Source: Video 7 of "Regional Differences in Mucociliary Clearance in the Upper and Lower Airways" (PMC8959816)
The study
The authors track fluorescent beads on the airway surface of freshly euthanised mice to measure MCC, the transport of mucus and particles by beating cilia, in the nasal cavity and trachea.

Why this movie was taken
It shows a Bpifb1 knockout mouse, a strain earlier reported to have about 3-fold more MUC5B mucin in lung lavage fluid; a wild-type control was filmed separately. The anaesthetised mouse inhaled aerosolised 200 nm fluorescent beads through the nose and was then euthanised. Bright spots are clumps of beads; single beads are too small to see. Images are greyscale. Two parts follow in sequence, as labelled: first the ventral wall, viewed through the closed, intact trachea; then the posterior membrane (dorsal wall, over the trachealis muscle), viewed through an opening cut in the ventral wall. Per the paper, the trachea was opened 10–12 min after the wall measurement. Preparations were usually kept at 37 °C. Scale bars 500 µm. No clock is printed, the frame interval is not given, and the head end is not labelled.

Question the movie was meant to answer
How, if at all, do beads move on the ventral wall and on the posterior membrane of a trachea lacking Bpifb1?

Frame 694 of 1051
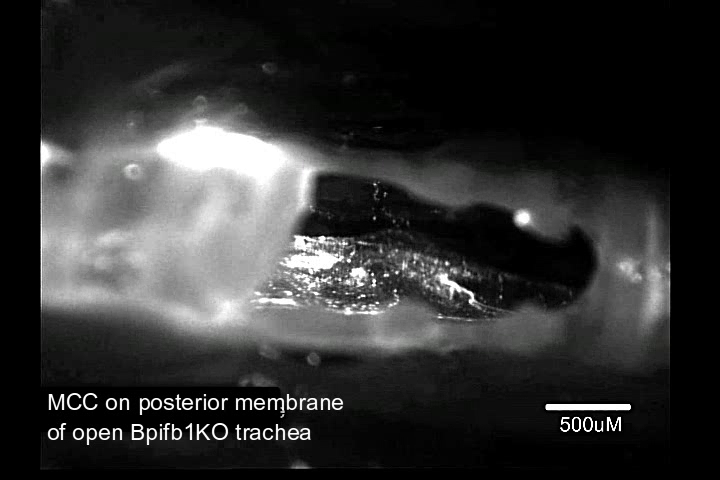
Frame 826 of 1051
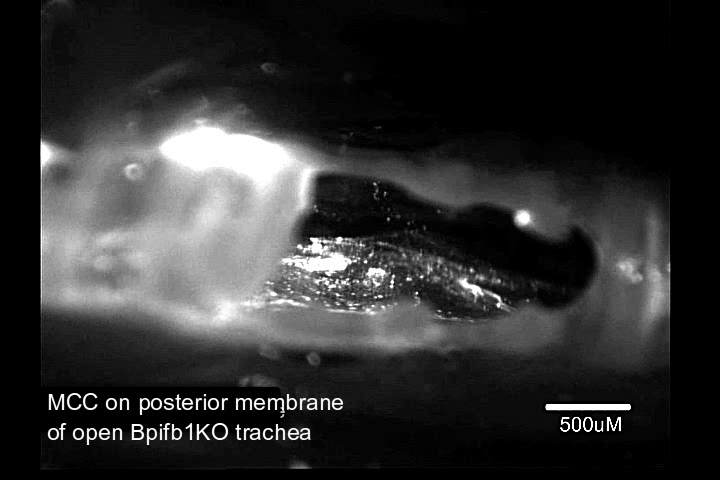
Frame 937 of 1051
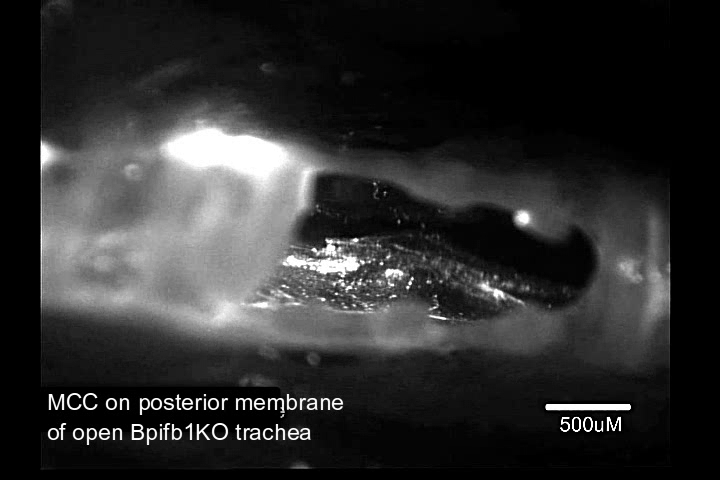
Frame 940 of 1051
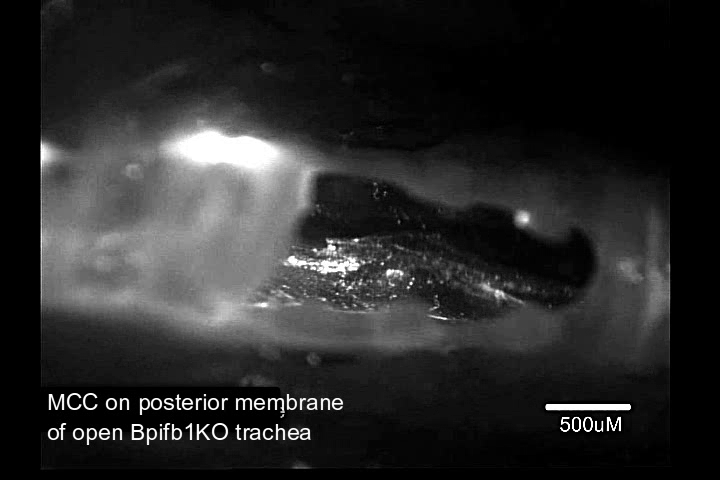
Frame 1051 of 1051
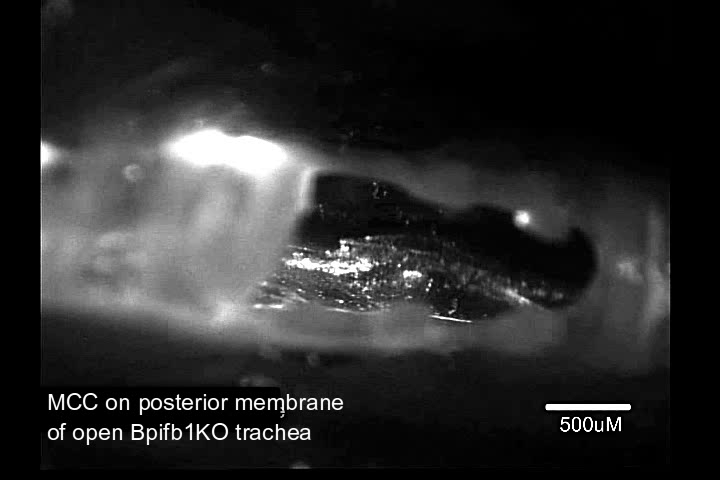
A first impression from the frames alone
Mucus accelerates as it travels while the upstream deposit keeps its pace, so the sheet is stretched. Dividing the note distances by frames over 694-826, 826-937 and 937-1051 gives about 0.68, 0.68 and 0.61 µm/frame for the deposit, 0.80, 0.88 and 0.92 for the cluster, and roughly 1.1, 1.3 and 1.4 for the streak. The deposit does not speed up, which argues against a global change such as warming or cilia recovering. A roughly steady spatial speed gradient fits better: beads accelerate as they enter faster territory. The spacing from deposit to streak therefore grows by more than 150 µm. A stretched sheet must thin, narrow or gain material. Stronger ciliary drive ahead, drag from mucus attached under the uncut wall, drainage or surface tilt could cause the gradient. The late changes are near measurement error.

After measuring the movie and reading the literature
Airway mucus speeds up downstream and is stretched
In one opened mouse windpipe lacking Bpifb1, mucus on the back wall moves at a speed set mostly by where it is, roughly doubling over about 1.5 mm so that its downstream part is drawn out and narrowed; the one normal mouse compared showed a similar speed-up.

Two things are missing, so they come first. No beat frequency, surface height or tether was measured, so the cause is untested. And the fixed-map idea fails for one of four landmarks.

The observation itself is sound. The view is steady to 0.25 px. The cluster goes from 0.82 to 0.99 µm per frame and the streak from 1.15 to 1.49, while the deposit body falls from 0.74 to 0.65. So the deposit slows slightly rather than keeping pace, and its front edge pulls away. The gap from deposit to streak grows by about 225 µm.

Speed depends mainly on place. Among 4,437 vectors, position explains 69% of the variance and time 0.2%. Along the central lane speed rises from 0.69 to 1.85, with a positive slope in four of four time blocks. A map fitted to the early frames explains 70% of the later variance (57% in reverse) and predicts the deposit front, cluster and streak within 0.03 µm per frame; the deposit body moves at 0.66 where 0.89 was predicted. That mismatch, and the 5-15% upstream slowing, leave room for drag on the deposit.

Stretching is real but regional. In the downstream zone 23 of 29 bead triangles lengthen, 25 narrow and 19 do both, with area nearly unchanged; near the uncut wall only 31 of 72 lengthen. Over the whole sheet 31 of 64 long tracks speed up and 20 slow down; of those starting downstream, 11 of 13 speed up. Some patches are slightly compressed. Tilt alone would need about 2.4 mm of depth, more than the lumen in Figure 3, but may contribute.

The wild-type movie matters most. In Video 6 the main stream dips to 0.71 and rises to 1.70 at nearly fixed places, and an upper stream roughly doubles. Nothing here therefore points to Bpifb1, though there is one movie per genotype. Of three movies analysed, Video 6 agrees clearly, Video 4 weakly, and rabbit Video 5 disagrees, with two of three lanes slowing.

The best guess at cause, which is inference, is uneven ciliary drive plus channelling into membrane folds. The paper attributes bead lines to such valleys, but reports only mean rates and says the mechanism was not investigated. Varying speed along single mucus bundles and cilia-driven stretching of anchored strands are known in pigs. What is left as new is modest: a largely position-locked speed map, and measured lengthening with narrowing, on a mouse posterior membrane.

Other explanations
1. Global change in time (warming, recovery): about 3% as main cause. Time alone R2 0.002; upstream slows while downstream does not.
2. Tilt or curvature: about 4% as sole cause. Constant true speed would need tilts to 68 degrees and about 2.4 mm depth change, about twice the roughly 1.1 mm lumen I estimate by eye from Figure 3. Part of the lengthening, and the steps, could still be tilt; no focus stack exists.
3. Drag or tethering at the upstream deposit: about 35% as a contributor. For: the deposit body is the one landmark that runs slower than the held-out map and it slows. Against: no recoil was noted, although none was specifically searched for; the strongest stretch is well downstream.
4. Drainage under the lips or into the deep right end: about 10%; untested.
5. Drift, splice or brightness artefact: about 1%; late flicker alters contrast.
6. A Bpifb1 effect: about 5%; the wild type shows a similar map, but with one movie per genotype a difference in size cannot be judged.

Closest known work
Nearest: PMC5596833 (opened by passages): piglet mucus bundles move intermittently at varying speed, with speed measured at five points along each of 31 bundles, and anchoring by MUC5AC is proposed. Same: uneven speed along one piece of mucus, possible retention. Differs: gland-derived bundles in pig, intermittent; here a broad moving layer with a mostly fixed speed map, in mouse.
PMC9060506 (opened by passages): cilia stretch pig mucus strands anchored at gland ducts, with recoil in cystic fibrosis. Same: ciliary pull lengthens mucus. Differs: anchored strands; no anchor or recoil shown here.
PMC6662859 (opened by passages): rat tracheal particle speeds vary widely; distributions, not a fixed map.
PMC8959816 (source, opened): same footage, mean rates only.
PMC10661087 (search abstract only): strands reoriented by sticking to goblet-cell threads.
Rogers et al. 2018 not found, not read.
Left as new: the position-locked speed map and measured lengthening with narrowing on a mouse posterior membrane.

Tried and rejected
A first velocimetry run capped speed near 1.1 µm/frame because its search range was too small; redone in a check. Wild-type scale first taken as 74 px (31 speeds); the bar measures 95 px, corrected in a check. Speed steps tied to cartilage spacing: dropped, since step spacing differs (about 630 µm KO, 400 µm WT). The in-sample landmark match was replaced by a held-out test. The streak tail was a poor track (match down to 0.71) and not used. 'Stretch everywhere' was dropped: upstream triangles do not lengthen.

